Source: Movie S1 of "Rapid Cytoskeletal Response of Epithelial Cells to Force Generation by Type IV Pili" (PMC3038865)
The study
Neisseria gonorrhoeae pulls on host cells with retractile surface filaments, type IV pili. The authors replace the bacterium with a 2 µm latex bead coated with a pilus preparation, place it on a cultured human epithelial cell (Hec1B) with laser tweezers, and test whether pulling on it affects the cell's cytoskeletal proteins.

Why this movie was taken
It is the actin recording with pilus-coated beads and applied force. The cell expresses actin-EGFP (grey, brighter where there is more actin-EGFP). The trap is moved back and forth by ±0.5 µm at 10 Hz, giving forces of roughly 30–100 pN. The bead carries no stated fluorescent label, and its position is not marked in the frames supplied. Single panel, one confocal plane, shown as a sliding average over four images (1 min). The printed clock (min:s) runs from 00:00 to 20:00, about 15 s per frame. Scale bar 5 µm.

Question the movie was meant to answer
Does the distribution of actin-EGFP in the cell change while force is applied to the bead, and if so, where and when?

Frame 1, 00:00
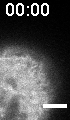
The Hec1B epithelial cell maintains a thin actin cortex beneath its membrane, where filaments continually assemble, are crosslinked and pulled on by myosin, and disassemble within seconds to minutes. Actin-EGFP joins this turnover but also labels unpolymerised monomer, so a local rise in signal would mean that actin has accumulated, not necessarily that filaments have grown. In infections, gonococci bind host cells through type IV pili and retract them, and actin and other cortical proteins gather beneath adherent microcolonies. Here the pilus-coated bead supplies the adhesive surface, while the oscillating trap replaces retraction with a 30–100 pN pull, testing whether the cell responds to that load by redistributing its actin.

At the start, the cell shows no focal actin recruitment: actin-EGFP is spread through the cell as a fine mottle, and no ring or plaque of about bead size stands out. The signal fades gradually at the free margin, probably because the cell surface curves out of the confocal plane. A few inner regions contain less actin, probably where organelles or vacuoles exclude it; one is roughly 2 µm wide, but nothing identifies it as the bead site. Slightly brighter patches beside it and near the margin form the baseline against which any later accumulation must be judged.

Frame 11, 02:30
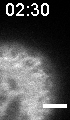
The cell is remodelling actin near its free margin, but it has not yet built a clear focus of bead size. A short streak beside an actin-poor pocket was already faintly visible at the start; it sharpens from about 00:45 to 01:45, and more streaks and pockets form around it. By 02:30 one pocket, about 1.5 µm wide, has a brighter, incomplete rim. A smaller dark spot was there at the start too, so the pocket has enlarged rather than appeared from nothing.

Filaments being bundled or gathered into cortical folds would probably produce this pattern. Actin collecting around the bead contact is possible too, but the bead is unmarked and ordinary ruffling could look the same. After 01:30 the bright cortex beside the pocket also reaches nearly 1 µm farther outward, through local spreading or a shift in the confocal plane. Deeper in, the actin-poor regions persist while the bright patch beside one fades, so the remodelling is strongest near the margin. Its dependence on force remains unproven.

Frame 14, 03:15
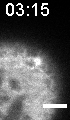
The cell is now concentrating actin into a focus near its free margin, the first accumulation that clearly exceeds the baseline mottle. It builds on the outer side of the rimmed pocket, where the rim was only slightly brighter at 02:30. Actin-EGFP rises there at each step until 03:15, when the focus is about 1.5 µm across and already at the display maximum, at least 1.4 times the deeper cortex. A short arc on the pocket's inner rim also strengthens, while the deeper cortex stays level, so this is local recruitment rather than a cell-wide rise.

As the focus forms, the cell's side margin advances by 0.8–0.9 µm, and an inner actin-poor region becomes rounder and darker without gaining a comparable rim. The cell may be spreading here, or the confocal plane may have moved, which could have brought cortical actin into view but would not by itself pick out one spot. Local filament nucleation, or myosin gathering existing cortex, could act this fast; the 1 min averaging probably blurs a sharper onset. The size fits a contact with part of a 2 µm bead, and pulling there may be the trigger, but a ruffle or membrane fold remains possible.

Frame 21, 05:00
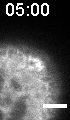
The cell keeps its actin focus and enlarges it, so this is sustained recruitment rather than a passing flicker. Until about 03:45 the focus stays compact and bright on the outer side of the pocket. Actin-EGFP then extends along the margin side, away from the upper edge, and by 04:30 the focus is elongated. By 05:00 it has broken into several bright clumps, and the pocket's opposite rim has brightened too. Together they form an uneven, incomplete ring about 3 µm across around a smaller dark centre.

Actin around a 2 µm bead could look like this, with new filaments probably assembling beside older ones as the first patch turns over or spreads. That makes a bead contact more plausible than at 03:15, though a folding ruffle is still possible. The inner actin-poor regions shift by about half a micrometre and change shape without gaining bright rims; slight cell movement may explain part of the focus's displacement, but not its enlargement.

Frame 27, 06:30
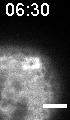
The cell is closing its broken actin clumps into a nearly continuous ring, so recruitment is both growing and becoming organised around one point. Until about 05:45 actin-EGFP is concentrated on the margin side. The side facing the cell interior then fills in, and by 06:15 a second bright clump there has joined the first along the lower rim. The ring is now roughly 3.5 by 2.5 µm, with a dark centre under 1 µm wide, and the enriched area has grown from about 3.5 µm² at 05:00 to 5 µm².

That centre hardly moves while the nearby cell margin withdraws by about 0.5–0.9 µm and an inner actin-poor region shifts and blurs, which suggests that actin is organised around a fixed contact. The blurring hints at a focal shift, but the ring gains actin while the rest loses definition, so better focus is unlikely to explain its growth. This strengthens the case for the bead over a drifting ruffle. The small centre could be a cap of the bead, or membrane drawn around it, cut by the confocal plane. New assembly and myosin-driven gathering of cortex both remain possible. A thin streak on the side margin sharpens around 05:45–06:00 and then fades, unlike the persistent ring.

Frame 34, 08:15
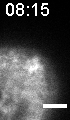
The cell is now losing actin from most of its ring, so the organised state at 06:30 was short-lived. The ring keeps its shape until about 07:00, although it is already dimming, and rounds up by 07:30 as the clump facing the cell interior fades into it. Actin-EGFP then falls on the upper, interior and margin sides, the dark centre fills in, and by 08:15 a compact patch about 2 µm across remains on the lower side within a fainter halo. The lower rim itself has not dimmed, so the loss is one-sided rather than a collapse of the whole structure.

The nearby cortex keeps most of its signal, which argues against bleaching alone. Filament disassembly outpacing new assembly could clear the other sides this fast. However, the inner actin-poor regions also become indistinct and the margin continues to draw in, so cell movement or a focal shift may have carried the outer part of the ring out of plane. Losing the centre weakens my case for a fixed bead contact. A small spot several micrometres away brightens, then fades by 08:15, showing that brief accumulations also occur elsewhere.

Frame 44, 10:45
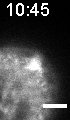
The cell is recruiting actin again at the same site, now as a solid plaque rather than a ring, so the decline at 08:15 was a pause or rearrangement and not the end of the response. Until 09:00 the remnant stays weak and mainly changes shape, sending a short extension away from the upper margin, toward the deeper cortex. Actin-EGFP then rises steeply by 09:30, and by 10:15 the extension has gone and the patch is a filled, roughly triangular mass about 3 µm across, still present at 10:45.

The surrounding cortex does not brighten with it, which favours local accumulation, probably nucleation of new filaments plus inward gathering of cortex. The cell margin was at its most withdrawn at 09:00 and then edges outward as the inner actin-poor regions slowly sharpen, so returning focus may contribute. It cannot be the whole cause, because by 09:30 the site already holds more actin, relative to the cortex, than the ring did at its peak, while those inner regions are still blurred. Regrowth within about 1 µm of the old ring suggests a persistent local cue, which restores some of the case for a bead contact, although no bead-shaped gap remains. Fainter specks along the side margin stay far weaker.

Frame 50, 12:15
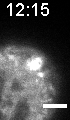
The cell is enlarging its actin plaque, which becomes rounder as the cell margin spreads past it. From about 11:15 the triangular patch loses its corners, and by 12:15 it is a nearly round body about 3 µm across, still centred within about 0.3 µm of its 10:45 position, with its strongly enriched area about half as large again. Its core is at the display maximum, so whether it also became denser can't be judged. Beside it along the side margin, faint actin specks gather from 11:15 into a separate focus about 1 µm wide, probably a new assembly site or a fragment drawn together by myosin.

Dim cortex now extends roughly 1 µm beyond the plaque, and the upper margin advances by about half a micrometre. This could be a spreading lamella, but the inner actin-poor regions also sharpen, so a focal shift may contribute to both the advance and the plaque's growth. A plaque that stays put as the edge moves fits a locally anchored cue, such as a bead contact, better than a travelling ruffle. A tiny pit in its margin side is too small to be the bead's full outline.

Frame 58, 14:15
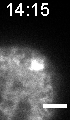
The cell is trimming its actin plaque while holding a dense core, so the response is being maintained but no longer expands. The separate small focus fades first: it dims by 13:00, is only a faint streak by 13:30 and is gone by 14:00. It leaves without visibly travelling into the plaque, which favours filament disassembly over merging and marks it as a transient side assembly. From about 13:15 the plaque loses actin-EGFP along its upper side, and by 14:15 it is an uneven mass about 2.5–3 µm across, with its saturated core on the lower side.

Turnover is probably outpacing assembly at the plaque's edges. The core lies about half a micrometre nearer the side margin; the inner actin-poor regions shift slightly the same way, so cell movement may explain part of this. Those regions also blur after 13:30, and the dim fringe beyond the plaque narrows, so a focal shift may exaggerate the loss and weakens the spreading-lamella reading. Persistence at one site still fits a bead contact.

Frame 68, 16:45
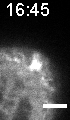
The cell is reshaping its actin plaque around a core that stays in place, so recruitment here has outlasted the trimming seen at 14:15. The plaque first loses its shoulder toward the side margin and becomes more compact by 15:30. From about 16:00 actin-EGFP extends toward the upper margin, and by 16:45 a dimmer, tapering projection reaches 1–1.5 µm beyond the core. New filaments may be growing outward or nearby cortex may be drawn in; the cortex beside the projection dims, but the core is saturated, so I can't tell whether it gained that actin.

Along the side margin, a small spot brightens until about 15:30 and gives way to a strand ending in a new spot near the plaque. Upper cortical patches also sharpen into a streak. Both remain much weaker than the plaque, and probably reflect ordinary cortical bundling or folding. The inner actin-poor regions sharpen and blur unequally, so a simple focal shift explains this poorly. The stable core still fits an anchored bead contact, though force dependence remains untested here.

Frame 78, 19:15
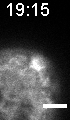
The cell is drawing its actin plaque back together and then starting to lose actin from it, though the site remains occupied. Until 17:30 the plaque keeps its tapering projection; by 18:00 this has shortened and broadened while a lobe forms on the lower side. The plaque is rounder by 18:45, and by 19:15 its saturated core has shrunk and become uneven within a dimmer halo, all within about half a micrometre of its earlier position. The projection therefore looks like a temporary extension rather than sustained outgrowth, with disassembly now probably outpacing assembly.

The upper cortical streak disperses into mottle, and the strand along the side margin loosens into a weak patch, consistent with ordinary cortical turnover. However, the inner actin-poor regions blur and the upper margin draws in slightly, so a focal shift may exaggerate the late dimming. About 16 minutes after the first focus, actin is still enriched at this site, which fits an anchored bead contact but cannot prove that force maintains it.

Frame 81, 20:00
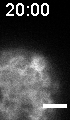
The cell is now losing actin from its plaque faster than it replaces it, continuing the decline that began by 19:15. Actin-EGFP falls at each step, and within 45 s its excess at the site drops by about half. The saturated core breaks up first, leaving an uneven patch about 2.5–3 µm across that still averages about 1.4 times the deeper cortex. The 1 min averaging may hide a faster loss. Filaments are probably disassembling or dispersing throughout the plaque.

Neighbouring cortex dims by only about 5%, which argues against bleaching. A focal shift is harder to dismiss: the upper margin draws in by about 0.3 µm, back to where it stood in the weak spell at 09:00, and the inner actin-poor region was already too blurred to report a further change. A thin strand from the plaque along the side margin persists until 19:45, then fades into mottle.

Across the movie, actin redistributed locally from about 03:00, forming a ring, thinning, then rebuilding as a plaque at nearly the same site. A bead contact remains the likeliest cue, but showing that force drives the response would need an unpulled bead for comparison.

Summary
The Hec1B cell keeps a thin actin cortex that constantly assembles, is pulled on by myosin, and disassembles, so a local cue can concentrate actin within minutes. At 00:00 actin-EGFP was spread as a fine mottle with no focus. From about 02:30 the cortex near the free margin reorganised around a small actin-poor pocket, and by 03:15 a distinct focus stood beside it while the margin advanced. Actin spread around the pocket as an incomplete ring at 05:00 that was nearly closed by 06:30. The ring then lost actin on all but its lower side and was weakest around 08:45–09:00.

The cell then recruited actin again within about 1 µm of the old ring. It built a solid plaque by 10:15, which enlarged by about half by 12:15. A saturated core persisted through trimming and reshaping at 14:15–18:45, then broke up by 20:00, leaving a patch about 1.4 times as bright as the deeper cortex. New nucleation and gathering of existing cortex are both plausible sources. Actin-EGFP shows accumulation but cannot separate the two.

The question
Yes: actin-EGFP redistributes during the recording, mainly at one site 2–3.5 µm across near the free margin. The even mottle at 00:00 compared with the broken ring at 05:00 and the plaques at 10:45 and 14:15 shows this clearly; 20:00 shows the decline. The deeper cortex does not brighten with the site and fades by about a quarter over 20 min, probably mainly through bleaching, so this is local enrichment. Focal shifts may alter its apparent size and brightness, and the brightest pixels are clipped from 03:15, so the true peak is unknown.

The movie answers the wider question only partly. Size, persistence and position fit a bead contact, but the bead is unmarked. There is no unpulled bead or force-off period here, so adhesion alone, or a spontaneous cortical event, could explain the response. In other gonococcal infections of epithelial cells, actin and ezrin gather beneath adherent bacteria, and this requires pili (PMC8668114), so such a cue is credible.

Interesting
1. Actin accumulates in two waves at one site, the first largest at about 06:15–06:30 and the second from about 12:00, with a dip near 08:45–09:00. This could reflect delayed negative feedback or a contact that is lost and renewed. I'm fairly sure of the sequence, less sure of the dip's depth: it falls when the margin is most withdrawn and the inner actin-poor region is most blurred. Focus cannot explain everything, since the site outgrew the first ring by 09:30 while that region was still blurred. Z-stacks with a tracked bead and a second membrane marker would test it.

2. The first wave forms a ring around a dark centre, the second a filled plaque. The cell may first build a cup around the bead, then a cap beneath or over it. This is a guess, since a plane cutting the structure at another height could look the same. The companion ezrin-EGFP recording of another cell shows a similar order, a dark pit with a bright rim near the margin at about 02:00–05:00, then a filled patch from about 07:00–08:00, so the sequence may be a repeatable feature. Three-dimensional imaging, with Arp2/3, formin or myosin inhibition, would separate geometry from mechanism.

3. The plaque declines after about 18:45 and halves in the last 45 s while nearby cortex changes little. The cell may be adapting to load, or the bead may have detached or been internalised. I'm only moderately sure the loss is real, because the margin again withdraws to its 09:00 position. Longer recordings with bead position and trap force, an outside-only bead stain, and force switched off and on would distinguish these.

